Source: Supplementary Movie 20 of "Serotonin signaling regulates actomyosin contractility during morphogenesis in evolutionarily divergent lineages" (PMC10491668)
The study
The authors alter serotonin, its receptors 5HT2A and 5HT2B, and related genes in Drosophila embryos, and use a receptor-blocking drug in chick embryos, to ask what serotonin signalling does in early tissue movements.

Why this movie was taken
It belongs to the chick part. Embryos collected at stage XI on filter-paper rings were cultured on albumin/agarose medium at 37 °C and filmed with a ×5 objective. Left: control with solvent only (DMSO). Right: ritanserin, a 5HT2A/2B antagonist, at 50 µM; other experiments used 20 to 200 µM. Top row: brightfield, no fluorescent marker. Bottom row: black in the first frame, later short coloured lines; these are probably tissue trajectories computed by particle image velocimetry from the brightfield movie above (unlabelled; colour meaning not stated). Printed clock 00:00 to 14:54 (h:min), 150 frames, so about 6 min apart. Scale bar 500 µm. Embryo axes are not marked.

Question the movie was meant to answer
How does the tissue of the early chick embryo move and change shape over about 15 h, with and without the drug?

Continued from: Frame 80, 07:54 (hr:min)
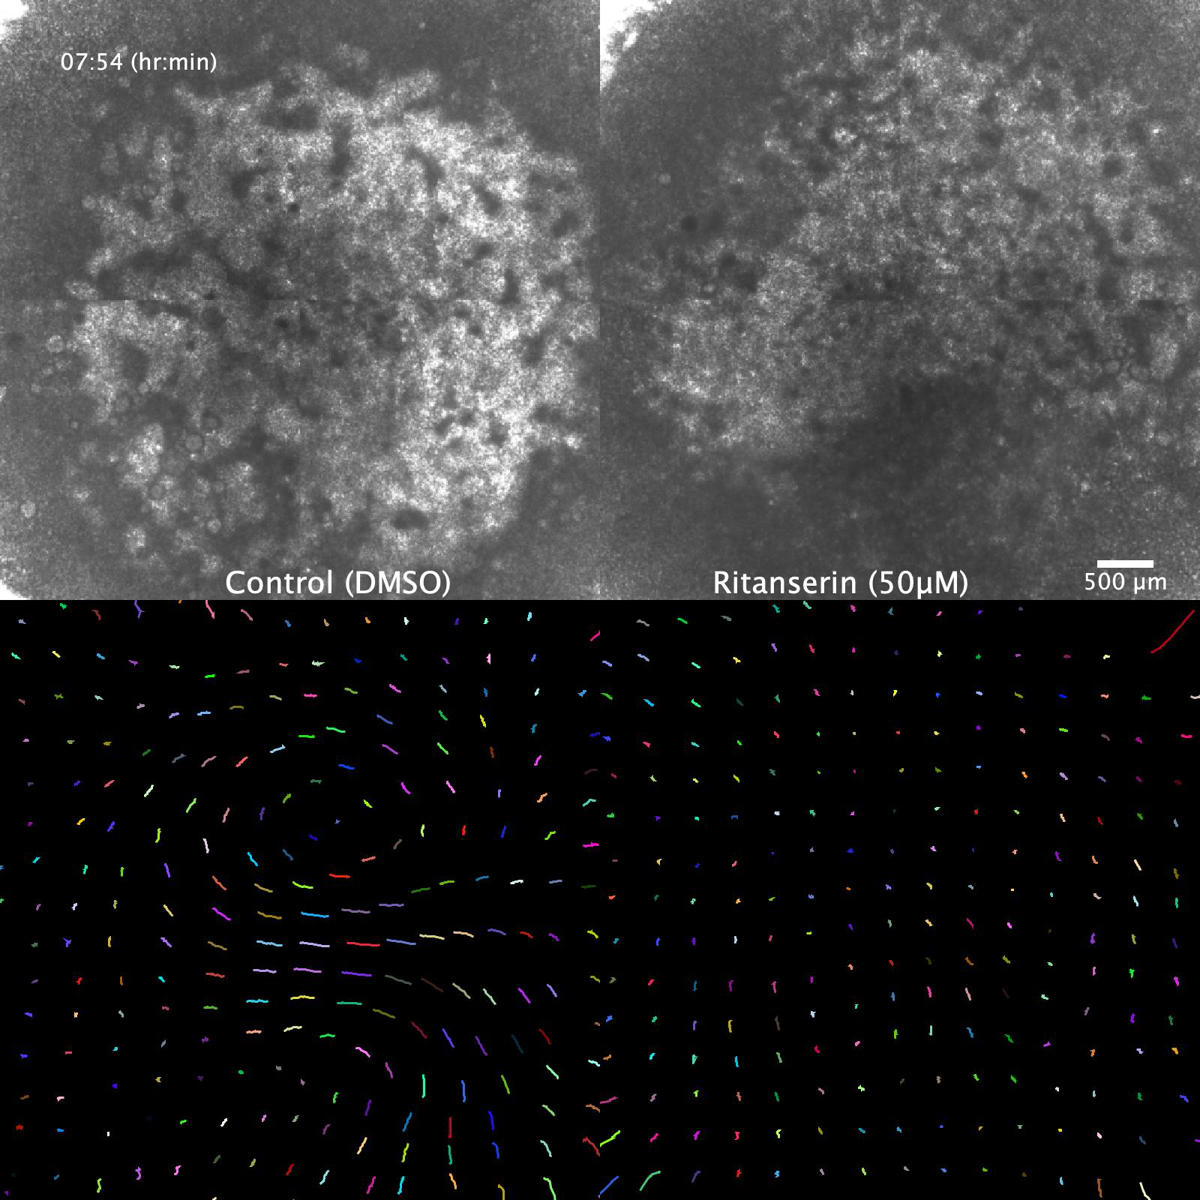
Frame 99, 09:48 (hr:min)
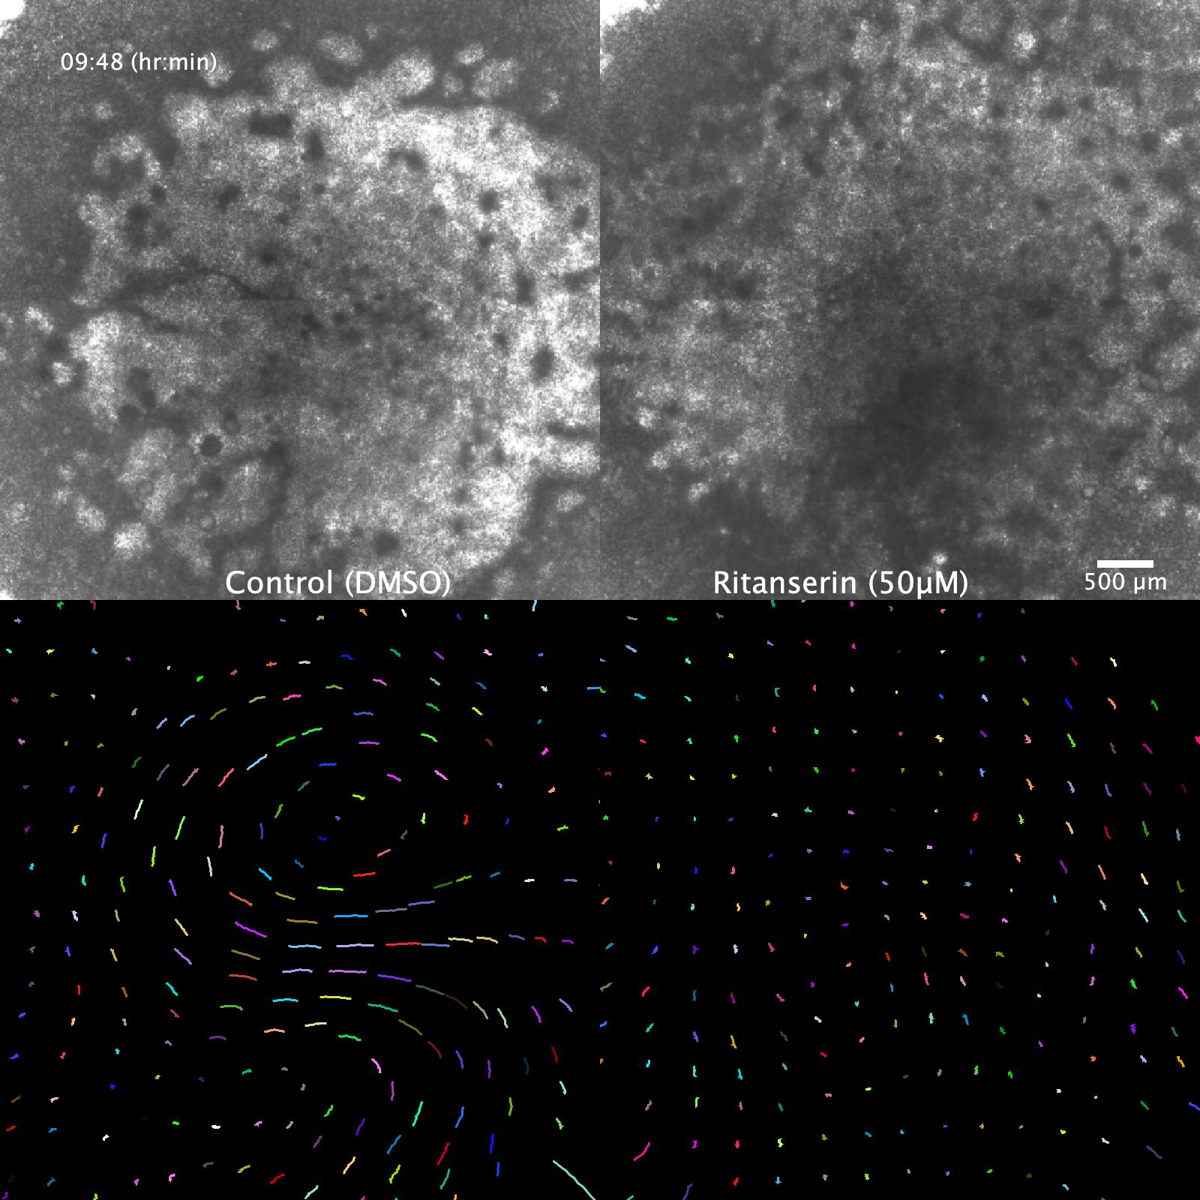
The control epiblast has strengthened its paired circulation but not closed it. The weaker loop's lateral limb now runs backward at roughly 0.5 µm/min yet hardly feeds the midline, whereas the other loop returns at 1 µm/min or more, replacing tissue that streams forward. Midline tissue advances about 300 µm in under two hours, roughly 2.5–3 µm/min, while far-anterior paths stay short. Continued intercalation is probably driving this.

Through the interval the control's posterior-central pellucida becomes smoother and greyer, leaving a clearer anterior crescent. Dark creases sharpen from the posterior flank toward the centre. They may be folds, or hypoblast and yolky cells drawn in by convergence; the sharpest lies several hundred micrometres off the flow midline, so it is not clearly the streak. The greying now persists and makes midline thickening more plausible. Translucent pockets also open in the surrounding opaca.

The treated epiblast keeps a complete but weak circulation: a central stream at about 0.8 µm/min leaves the dark zone, and both flanks return at 0.8–1 µm/min. The dark zone deepens and moves inward with this stream, so convergence may be building it as a thicker posterior midline, although retained yolk remains possible. The flow has the right form at roughly a third of the control's rotation, which argues for weakened drive over arrest.

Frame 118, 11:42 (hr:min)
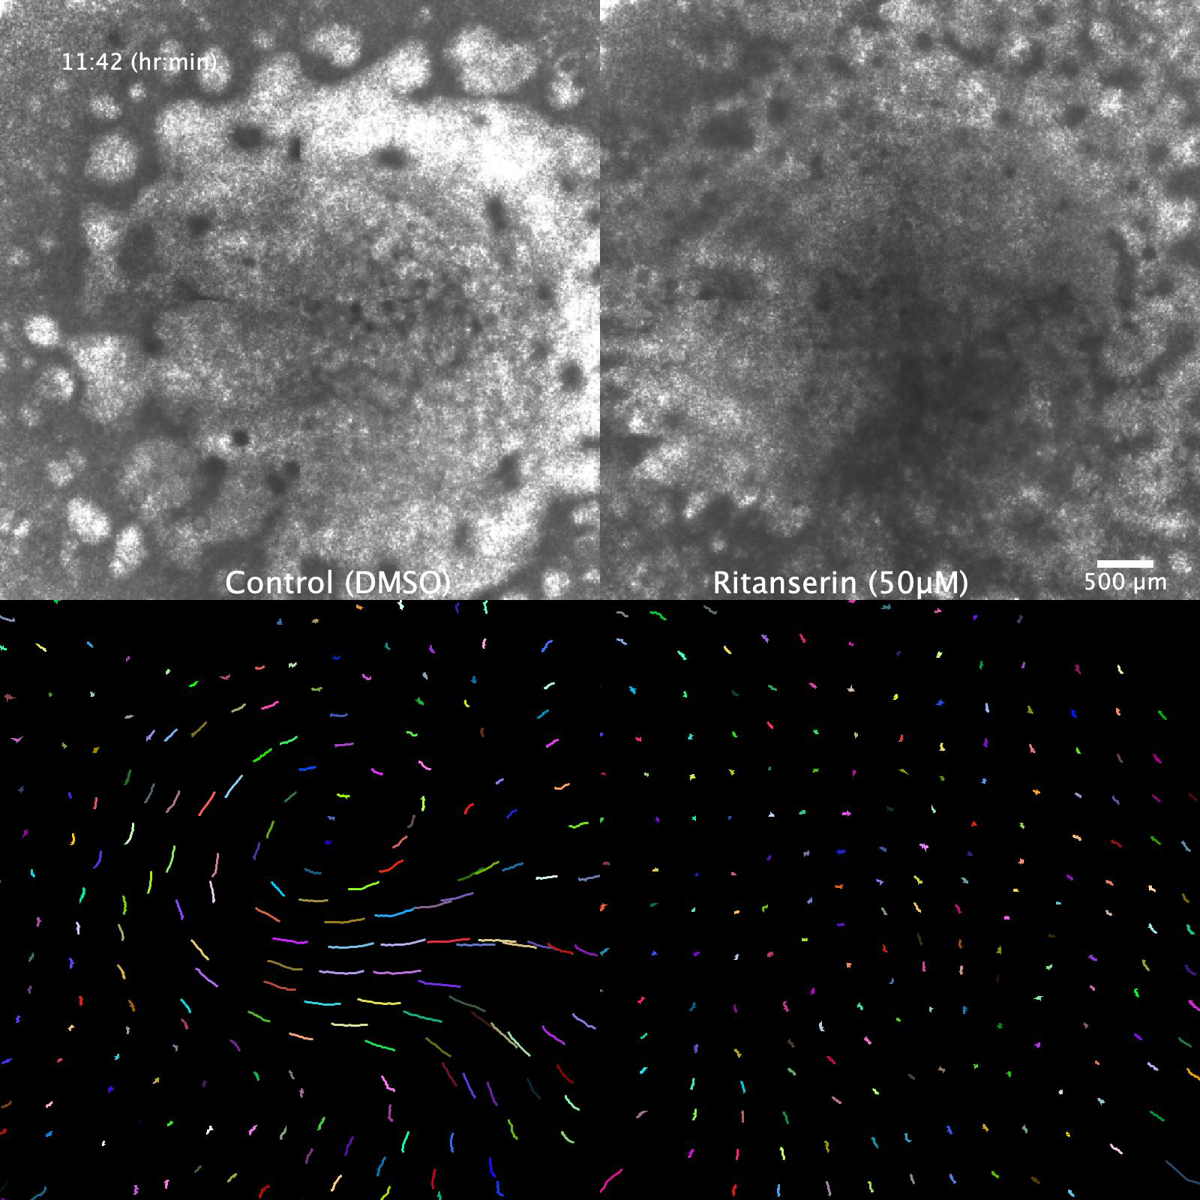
The control epiblast is pushing its midline stream farther toward the presumed anterior margin, where previously short paths now lengthen. Midline tissue advances roughly 350–400 µm, over 3 µm/min, so intercalation probably continues. One loop stays well formed; its partner opens into an anterolateral fan with a patchy return limb, so the circulation remains unequal.

From about 10:48, a grey, granular zone becomes clearer across the control's central pellucida, with a blunt anterior front and clustered dark spots. It could be a broad early streak or lower-layer cells carried forward; it still lacks sharp streak edges. The main crease swings toward the midline and shortens, which fits passive transport in the flow. Translucent pockets in the opaca enlarge and round up, probably as yolky tissue thins or fluid collects.

The treated epiblast sustains its paired circulation without strengthening it: the central stream slows slightly to about 0.6 µm/min, the flanks return at 0.7–0.9 µm/min, and from about 11:00 tissue ahead of the dark patch starts to follow. While the control's stream has sped up from about 2 to over 3 µm/min since 07:36, this flow has stayed level, which is harder to explain by a late start alone. Reduced contractility or toxicity fits better, though delay is not excluded.

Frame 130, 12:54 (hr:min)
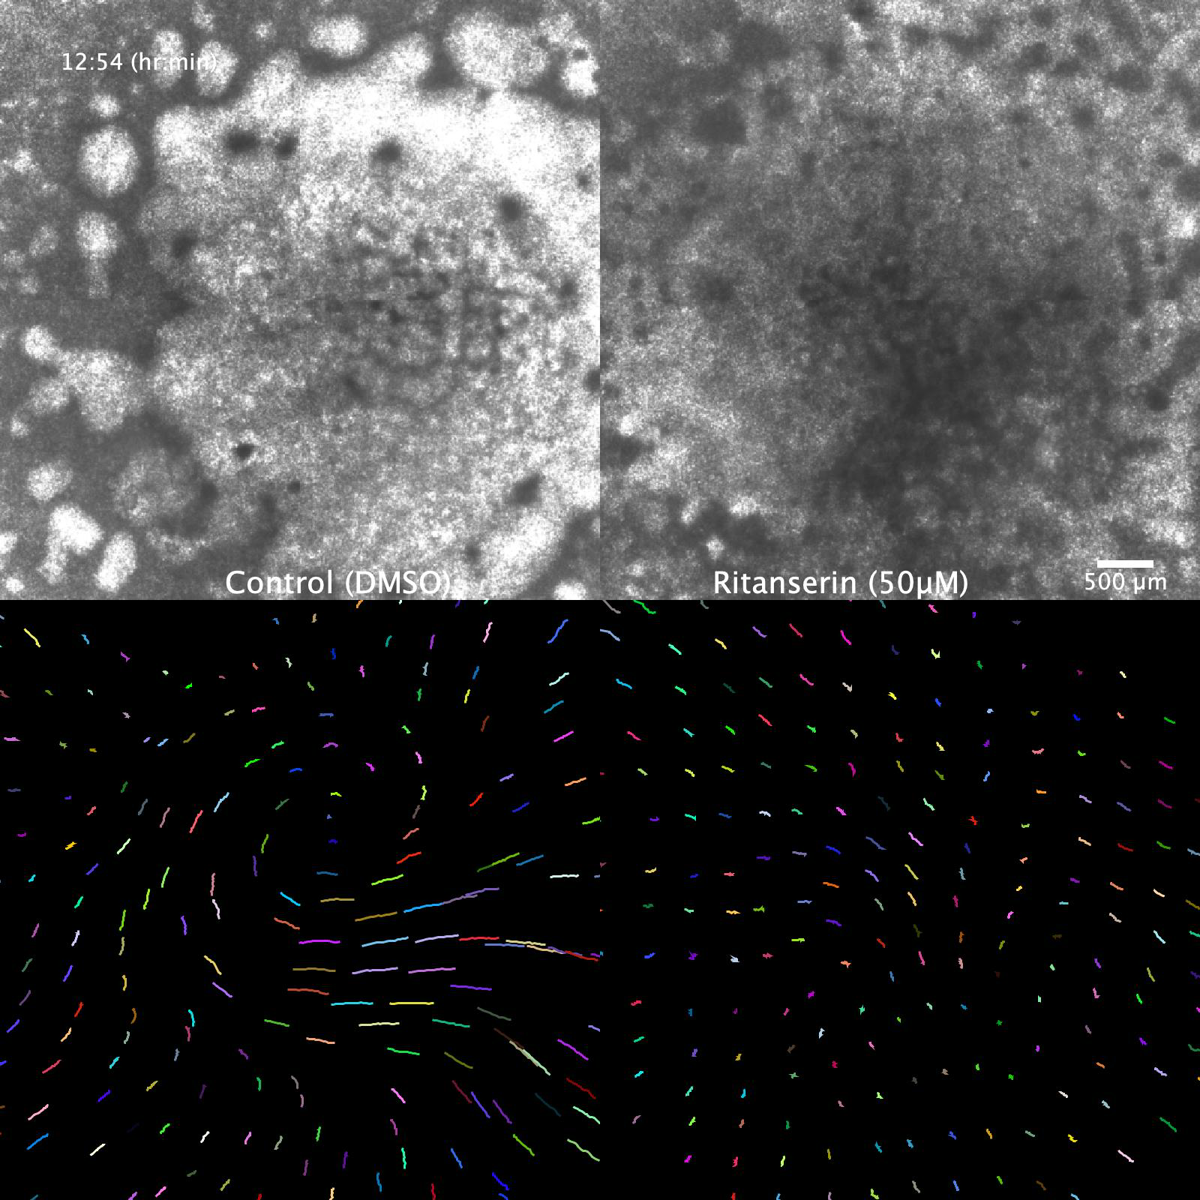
The control epiblast keeps driving its midline stream forward, by about 250–300 µm (roughly 4 µm/min), while its clearer loop weakens: the return paths shorten and the posterolateral and anterior rim paths lengthen outward. Intercalation probably still feeds the stream, with expansion increasingly superimposed on circulation.

The control's granular zone travels forward and, from about 12:06, resolves into a dark mesh around paler patches. It could be lower-layer cells gathering into cords, or tissue buckling as the stream meets slower anterior tissue. The posterior crease disappears, and the pellucida behind the mesh becomes paler, which weakens my reading of that greying as a broad streak.

The treated epiblast extends its stream beyond the dark patch: tissue ahead of it joins at roughly 1 µm/min, and paths fan mainly toward one flank, moving perhaps 50–100 µm. Tissue just behind the patch now moves outward at about 0.5 µm/min and no longer converges on its base, so the slow loops open into a fan. As in the control, late spreading is probably superimposed on a forward stream, here about a quarter as fast.

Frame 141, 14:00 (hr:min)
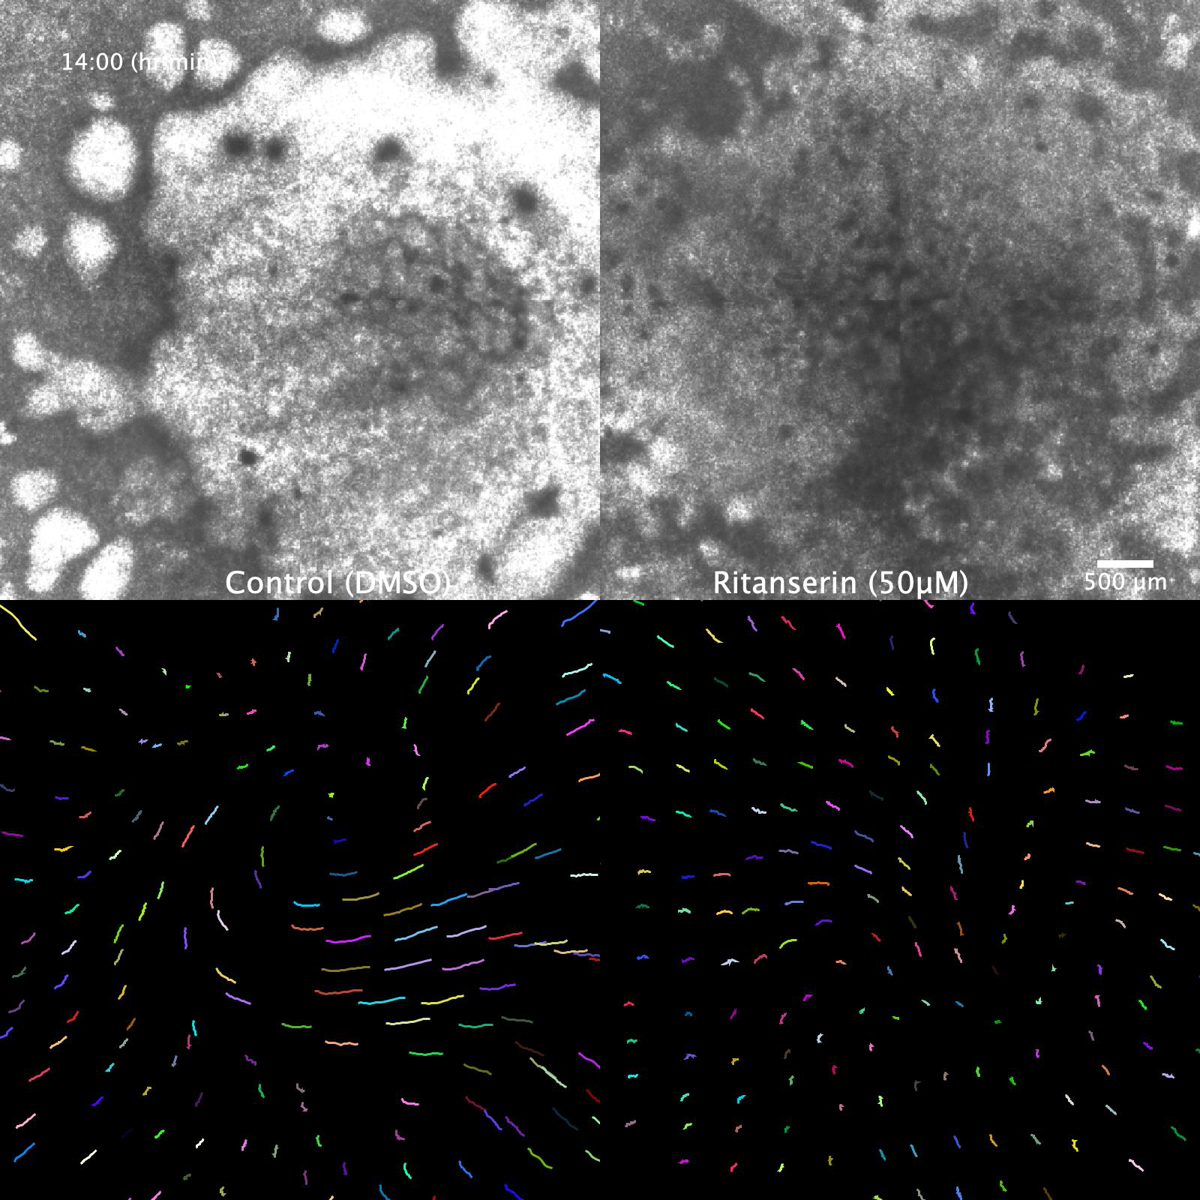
The control epiblast still drives tissue anteriorly, but the stream now piles up as it advances. Posterior midline tissue moves about 300 µm (4–5 µm/min) and more anterior tissue nearer 200 µm, so the rear is catching the front. Intercalation probably supplies the push, while slower anterior tissue resists or deflects it sideways. Behind the stream, the posterior rim moves the opposite way at about 1 µm/min, so the sheet parts there. In other chick embryos it separates both where epiboly opposes embryonic contraction and where intercalation splits the posterior mesendoderm (PMC12137940); this movie cannot tell which.

The mesh is carried forward, and its paler patches narrow and blur into a compact dark zone with a rounded front and two trailing limbs. Lower-layer cells being swept forward and compacted would explain this; in other chick work hypoblast is displaced anteriorly this way, though buckling remains possible. No streak is distinct behind it. Anterolateral patches move outward by 100–200 µm, so the pellucida keeps expanding.

The treated epiblast does the same at about 1 µm/min: tissue ahead of its dark patch streams forward and fans to both flanks, while tissue behind it moves outward at up to 1 µm/min. No loop closes, so the earlier circulation has given way to a diverging flow. The patch becomes more mottled in part, but tile seams cross it.

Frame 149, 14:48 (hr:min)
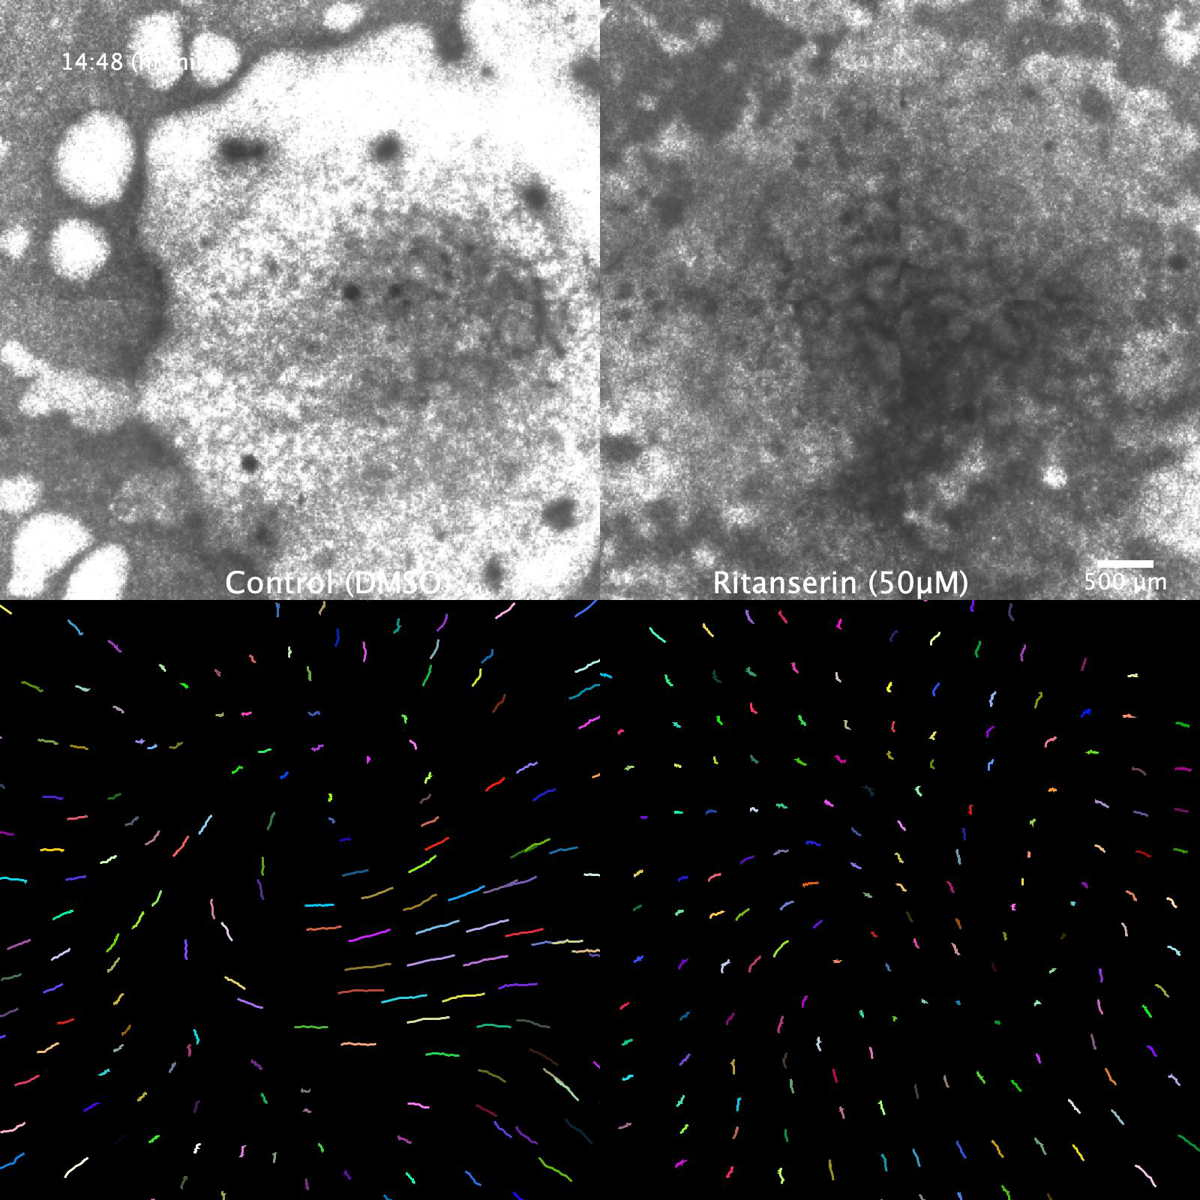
The control epiblast keeps feeding its midline stream: tissue along its core advances about 200 µm (roughly 4 µm/min) almost to the anterior margin, while one side lags at 100–150 µm. The front is thus no longer clearly slower than the rear, so intercalation probably continues without further pile-up along the core. The posterior rim still moves outward, now at about 1.5 µm/min by the fastest estimates. The dark zone's front moves forward, but its trailing limbs fade and it gains no density, which fits less compaction. One dark spot behind it darkens yet barely shifts while nearby tracks advance about 100 µm. It may lie in a layer uncoupled from the epiblast, though a tile seam runs close by. No streak is distinct. The opaca's translucent pockets round up, and the pellucida margin smooths and moves outward.

In the treated embryo, tissue ahead of the dark patch still advances at roughly 1 µm/min and tissue behind it moves outward faster than before, over 1 µm/min, still without convergence. Its dark patch develops curved bands around paler patches, and small clearings open beside it. This mesh, resembling the control's earlier one, suggests lower-layer rearrangement under a much weaker stream; delayed development also fits.

